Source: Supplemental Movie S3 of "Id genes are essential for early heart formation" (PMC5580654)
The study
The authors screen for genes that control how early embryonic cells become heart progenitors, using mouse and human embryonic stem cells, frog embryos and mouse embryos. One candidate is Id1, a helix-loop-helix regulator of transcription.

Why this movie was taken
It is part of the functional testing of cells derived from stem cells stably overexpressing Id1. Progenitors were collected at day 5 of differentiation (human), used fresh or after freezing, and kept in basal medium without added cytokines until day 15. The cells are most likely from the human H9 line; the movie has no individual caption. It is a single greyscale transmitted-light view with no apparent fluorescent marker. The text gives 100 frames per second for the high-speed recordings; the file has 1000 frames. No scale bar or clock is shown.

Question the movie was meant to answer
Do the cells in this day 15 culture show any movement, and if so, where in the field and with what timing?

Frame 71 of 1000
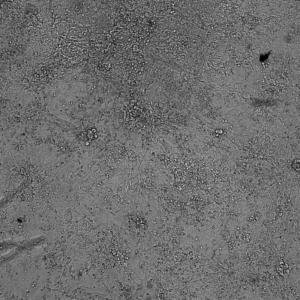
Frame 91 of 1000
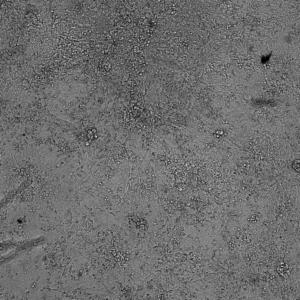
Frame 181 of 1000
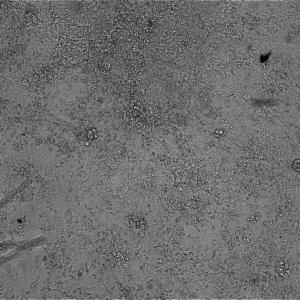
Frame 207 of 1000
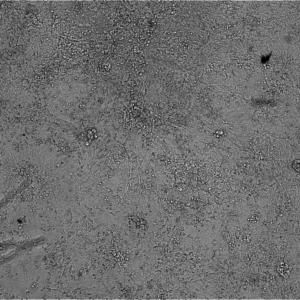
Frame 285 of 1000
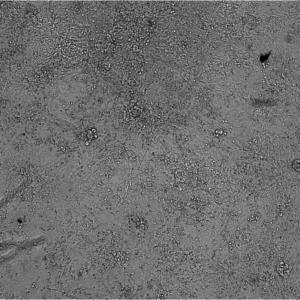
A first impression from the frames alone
The outward swing has a different spatial pattern from the inward pull, so it is not that pull played backwards. Seen: in each beat the speck is pulled toward the dense tissue, then swings past rest by about four fifths of that distance. The rounded cluster moves only about half as far as the speck inward, yet slightly farther than the speck outward. The outward phase lasts about twice as long as the inward one, and no second inward swing follows. Inference: a single contracting region with passive elastic recoil should keep roughly the same speck-to-cluster ratio in both phases. The changed ratio suggests a second active source, placed or timed differently. Viscous or unevenly adherent tissue could also change the ratio, and movement alone does not exclude this. Established: multiphasic displacement is reported in human cardiomyocyte sheets on rigid dishes despite matching action potentials [PMC9299844], so the phenomenon may not be new. The clean repetition in ten beats makes it measurable here.

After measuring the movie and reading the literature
Heart-cell sheet's outward swing is not elastic rebound
In one beating sheet of human stem-cell-derived heart cells, the swing back past rest is not a simple elastic rebound: in all ten beats it starts while the first region is still fully shortened, as another patch, which peaks later, is shortening.

What could not be tested comes first: no calcium, force, drug or soft-gel recording exists for this field, so active contraction of the late regions is inferred. The claim covers one field and ten beats.

Each beat pulls the sheet up and left, then carries part of it past rest to the lower right. The speck's outward swing is 0.87±0.05 of its inward pull. The rounded cluster moves 0.45±0.02 as far as the speck inward but 0.95±0.02 outward, in 10 of 10 beats. It goes farther than the speck only in full magnitude. A fixed feature stays within 0.17 px. Fewer than half of moving points clearly swing both ways.

The first reader's test was whether one pattern scaled in time reproduces the beat. It does not: one captures 60-61% and two 96% in 10 of 10 beats. Synthetic one-pattern movies return at least 99.8% in one. An earlier dense tracker failed that control, so mode counts and strain timing were redone.

Shortening explains the reversal. The top band peaks mostly at frame 6, the right-edge patch at 10-12, in that order in 10 of 10 beats. As the speck crosses rest, the top is still at 94-100% and the top-right at 93-100% of peak, in 10 of 10; the right edge is at 32-58%. Tissue cannot rebound from a region that has not let go. Lower-right and left regions are already 63-98% shortened, so this is overlap, not a clean switch.

Single-source passive models did not reproduce it: first pattern at least 91% in 150 one-dimensional and 98% in 60 two-dimensional draws, with overshoot at most 0.42 and 0.13. These are simple linear models. Tilt out of plane was not measured.

Against the reading: the right-edge patch lies near the border; one narrow strip there gave no late shortening; S4 calcium in another field shows lags of at most one image. In the other movies a second pattern appears in 3 of 3, without a synthetic control, and S5 has little overshoot (25 of 190 points).

The source paper reports only rhythmic contraction; Figure 3 plots calcium, voltage and rate. Multiphasic motion with stretched neighbours on rigid dishes is known (PMC9299844), as is contraction from multiple sites (PMC7511828). Left as new is the timing of reversal at the early region's peak. The first reader is right, with modest novelty. Calcium imaging in the same field would separate delayed activation from mechanical unevenness.

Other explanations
1. Elastic recoil of one contracting region: predicts one pattern and reversal only as that region relaxes. Against: one pattern 60-61% in 10 of 10 beats; crossing of rest at peak early shortening in 10 of 10. Probability 0.02.
2. One active region in viscous, unevenly adherent tissue: 150 random 1-D passive models gave first mode at least 0.91 and best overshoot 0.42; 60 random 2-D models gave first mode at least 0.981 and best overshoot 0.13. Observed 0.61 and 0.87. Linear toy models with assumed parameters do not exclude every case. Probability 0.05.
3. Out-of-plane tilt or focus change: image match stays high, but height is unmeasured. Probability 0.06 as main cause.
4. Drift, shake or tracking artefact: stationary feature and synthetic control speak against it. Probability 0.02.
5. Smooth travelling contraction versus patches (a sub-case of the best explanation): motion starts about 2 file frames earlier at the top than the bottom, but a plane fits only 26% of timing variance (using the weaker tracker). Undecided, leaning to patches.

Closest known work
PMC9299844 (opened), nearest: hiPSC cardiomyocyte monolayers on rigid dishes move in several phases despite identical action potentials; lost on soft gel or after detachment; modelled as some cells shortening while neighbours stretch. Same: multiphasic motion with simultaneous shortening and stretch. Different: other cells; passages read have no two-pattern test and no shortening map at the moment of reversal.
PMC7511828 (opened): contraction starts from multiple sites in hiPSC sheets and a central region 'may be passively stretched'. Different: speed and rate dependence; overshoot not discussed in passages read.
PMC6895104 (opened): primary, secondary and tertiary contraction origins with timing. Different: overshoot not treated in passages read.
PMC13492994 (opened in part): principal components and strain asynchrony in cardiac microbundles; different geometry.
Left as new: only the timing detail, that reversal occurs while the early band is at its peak, in 10 of 10 beats of one Id1-cell field.

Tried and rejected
Dense-flow mode count: failed its control, inventing a second mode of 0.16-0.30 in one-pattern movies; replaced by windowed correlation tracking, which passed (0.998), and the strain timing redone with it. Edge pre-stretch: inconsistent across beats in a check, not claimed. Plane wave: R2 0.26. Fixed-strip shortening at y 96-120: only about 0.2 px and of the wrong sign for late shortening, so it does not support the edge claim; patch fits at y 76-114 do. Calcium timing: S4 block lags at most one image, which gives no support for a long activation delay, but it is another field. Milliseconds: not given, frame timing uncertain.

